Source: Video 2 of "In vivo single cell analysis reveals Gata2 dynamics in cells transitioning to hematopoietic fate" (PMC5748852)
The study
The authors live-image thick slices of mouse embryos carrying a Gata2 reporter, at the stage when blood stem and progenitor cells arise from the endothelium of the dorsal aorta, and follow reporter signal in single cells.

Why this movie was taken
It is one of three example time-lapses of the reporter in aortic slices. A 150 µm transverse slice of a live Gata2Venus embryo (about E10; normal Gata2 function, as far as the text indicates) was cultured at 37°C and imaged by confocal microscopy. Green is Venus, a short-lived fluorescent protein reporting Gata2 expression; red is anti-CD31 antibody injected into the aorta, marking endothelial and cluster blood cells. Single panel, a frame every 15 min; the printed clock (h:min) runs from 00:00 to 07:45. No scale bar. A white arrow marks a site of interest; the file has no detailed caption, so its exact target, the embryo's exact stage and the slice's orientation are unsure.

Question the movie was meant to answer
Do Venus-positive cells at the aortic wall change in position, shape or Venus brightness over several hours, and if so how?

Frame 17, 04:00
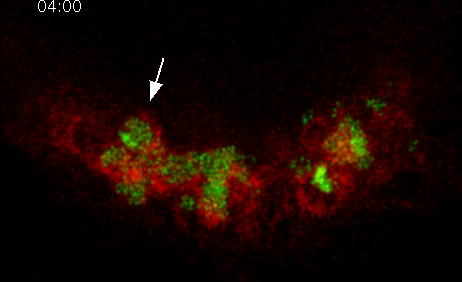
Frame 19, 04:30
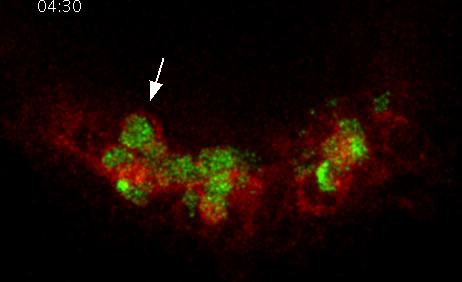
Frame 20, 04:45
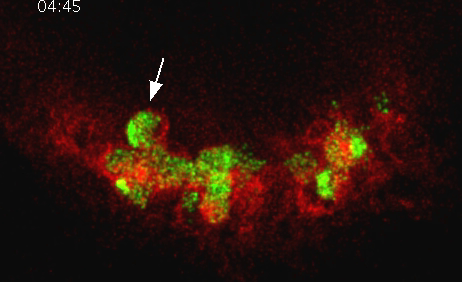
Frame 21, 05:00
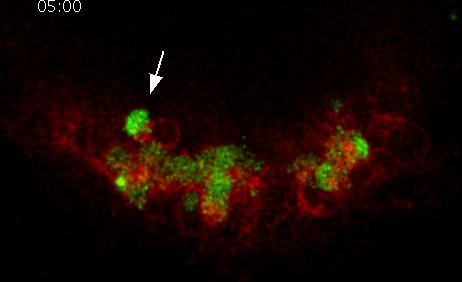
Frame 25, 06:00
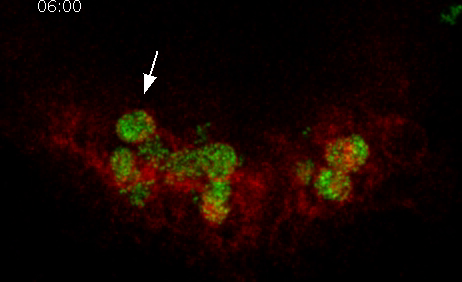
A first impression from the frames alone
Reversible compaction of the emerging cell, paired with a transient Venus-free CD31 ring. Seen: at 04:45 Venus moves to one flank and a Venus-poor space opens under the CD31 arch. At 05:00 the cell is small and intense beside a thin, nearly complete ring. At 05:15 the ring is gone and the cell is still compact, and by 05:30 the cell is larger, rounder and dimmer. The notes measure nearly constant summed Venus through these size changes, so concentration and dilution explain most of the brightness change. Inference: volume or membrane is exchanged between cell body and ring, as in a giant bleb or an expelled vacuole. This matters for the study because a size cycle can look like a pulse of Gata2 expression in mean brightness.

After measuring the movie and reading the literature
Shrinking Venus area may mimic a Gata2 pulse
In one cell leaving the mouse aorta wall, the glowing reporter area shrank for two frames and grew back while its summed signal changed little, so one spike in average brightness may partly reflect shape rather than gene activity; the second movie suited to the test did not repeat this link, and the empty ring beside the cell is unexplained.

Three things cannot be tested from this movie: whole-cell volume, total Venus in 3D, and whether the ring is a nucleated cell. The one test of generality available, Video 1, went against a rule: with a steady cell outline, Venus area and mean are uncorrelated and the sum varies by 17%. The claim is therefore about 1 event in 1 cell.

In that cell the observation stands. From clock 04:30 to 05:30 the Venus body goes from 1191 to 703, 697 and then 973 px (frames 19, 21, 22, 23) while its mean goes 83, 119, 126, 94. Radius of gyration, which does not depend on brightness, falls from 10.9 to 7.2 px, below every other tested frame, and returns to 10.5. Summed Venus stays within about 15% by any of the measures used. Frame 20 is a display glitch and its brightness is discarded. Against it, frame 19 is unusually large, and after correction for field flicker frame 12 is almost as bright in mean.

The CD31 ring is real at 05:00, closed over 92%, without Venus inside, and complete in that frame only.

What compacts may not be the cell. The paper's fixed tissue shows Venus as compact bodies within wider CD31 rims; at division Venus spreads and dims before two bodies separate; in Video 1 it occupies a shifting part of a steady round cell. A Venus-free space under CD31 could thus be ordinary Venus-poor cytoplasm. A bleb or vacuole of the same cell is still possible, and so is an overlapping Venus-negative cell, since such rings are common here. The volume match I first cited depends on threshold, and I withdraw it. Exchange of volume or membrane remains untested.

For the study, the useful point is narrow. Its measure is mean voxel intensity and its peak rule is 15%. In this cell the mean rises about 50% while the total barely moves. Fig. 2Bi plots a sharp peak for this cell at about that time; the best alignment puts it at frame 22, but I read the curve by eye, frame 21 does not fit, and panel labels disagree with the clock. The fall after the peak is faster than decay in raw data, but only at the decay limit after one field correction.

Vacuoles and blebs in emerging cells are known in zebrafish. The original z-stack, with total Venus and voxel number plotted separately, would decide the brightness question; a nuclear dye would decide the ring.

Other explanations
1. Ring is a separate Venus-negative CD31+ cell at another depth (about 40%). For: similar rings elsewhere; in frames 14-15 the ring crosses the Venus body; an arch returns in frames 25-27. Against: complete in one frame, timed with the compaction. Not excluded.
2. Real expression pulse (about 20%). For: the paper measures in 3D, and Video 1 shows total and mean varying without area. Against: total is nearly flat in this cell.
3. Rotation or shift of the Venus body in depth (about 25%, overlapping with the best explanation). In Video 1 Venus moves within a steady outline. Against: in a single plane or maximum projection a constant-volume rotation should not raise the mean. Projection type is not stated for this movie.
4. Display glitch or field flicker alone (about 5%). Frame 20 is a glitch and flicker is 18%, but size change in frames 21-22 does not depend on brightness.
5. Division or death (about 5%). Fig. S4 divisions show Venus spreading and then two bodies; here it condenses and returns as one. The cell fades from frame 29, so damage is not excluded.

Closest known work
PMC11136496 (opened), nearest: emerging zebrafish cells carry fluid pseudo-vacuoles bounded by luminal membrane that regress, putatively by chasing water. It cites cystic structures in mouse by electron microscopy and Sato et al. 2023 in birds (not opened). Same: an emerging cell with a membrane-bound space that changes size. Different: species, 3D membrane marker, no reporter-brightness effect.
PMC6105311 (opened): zebrafish emerging cells bleb basally and contract in about 40 min oscillations. Same: blebs, cyclic shape change. Different: basal side, apical closure.
PMC5748852 (source, opened): plots this cell's mean intensity and displays compact Venus bodies.
Left as new: one live mouse event in which Venus area and mean reverse together with little change in total, at or near a published peak. Searches found no such report; they match titles and abstracts only.

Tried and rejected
Frame 20 brightness: display glitch. Watershed outline failed in frame 16. Free circle search was ambiguous outside frame 21. Spherical volume match: depends on threshold and baseline frame, withdrawn. Conserved total in Video 1: first window mixed two cells; a cell-centred disc with steady outline still gave sum CV 17%, area-mean r -0.03, and area-sum r 0.71. Whole-cell compaction: withdrawn as a claim, because Video 1 shows Venus area changing without the outline. Lags -30 to +75 min against Fig. 2Bi. Rest-of-field flicker also follows the fine structure of Bi (r 0.56), a further reason for caution about small peaks. Searching for the reporter's construct paper did not find it.

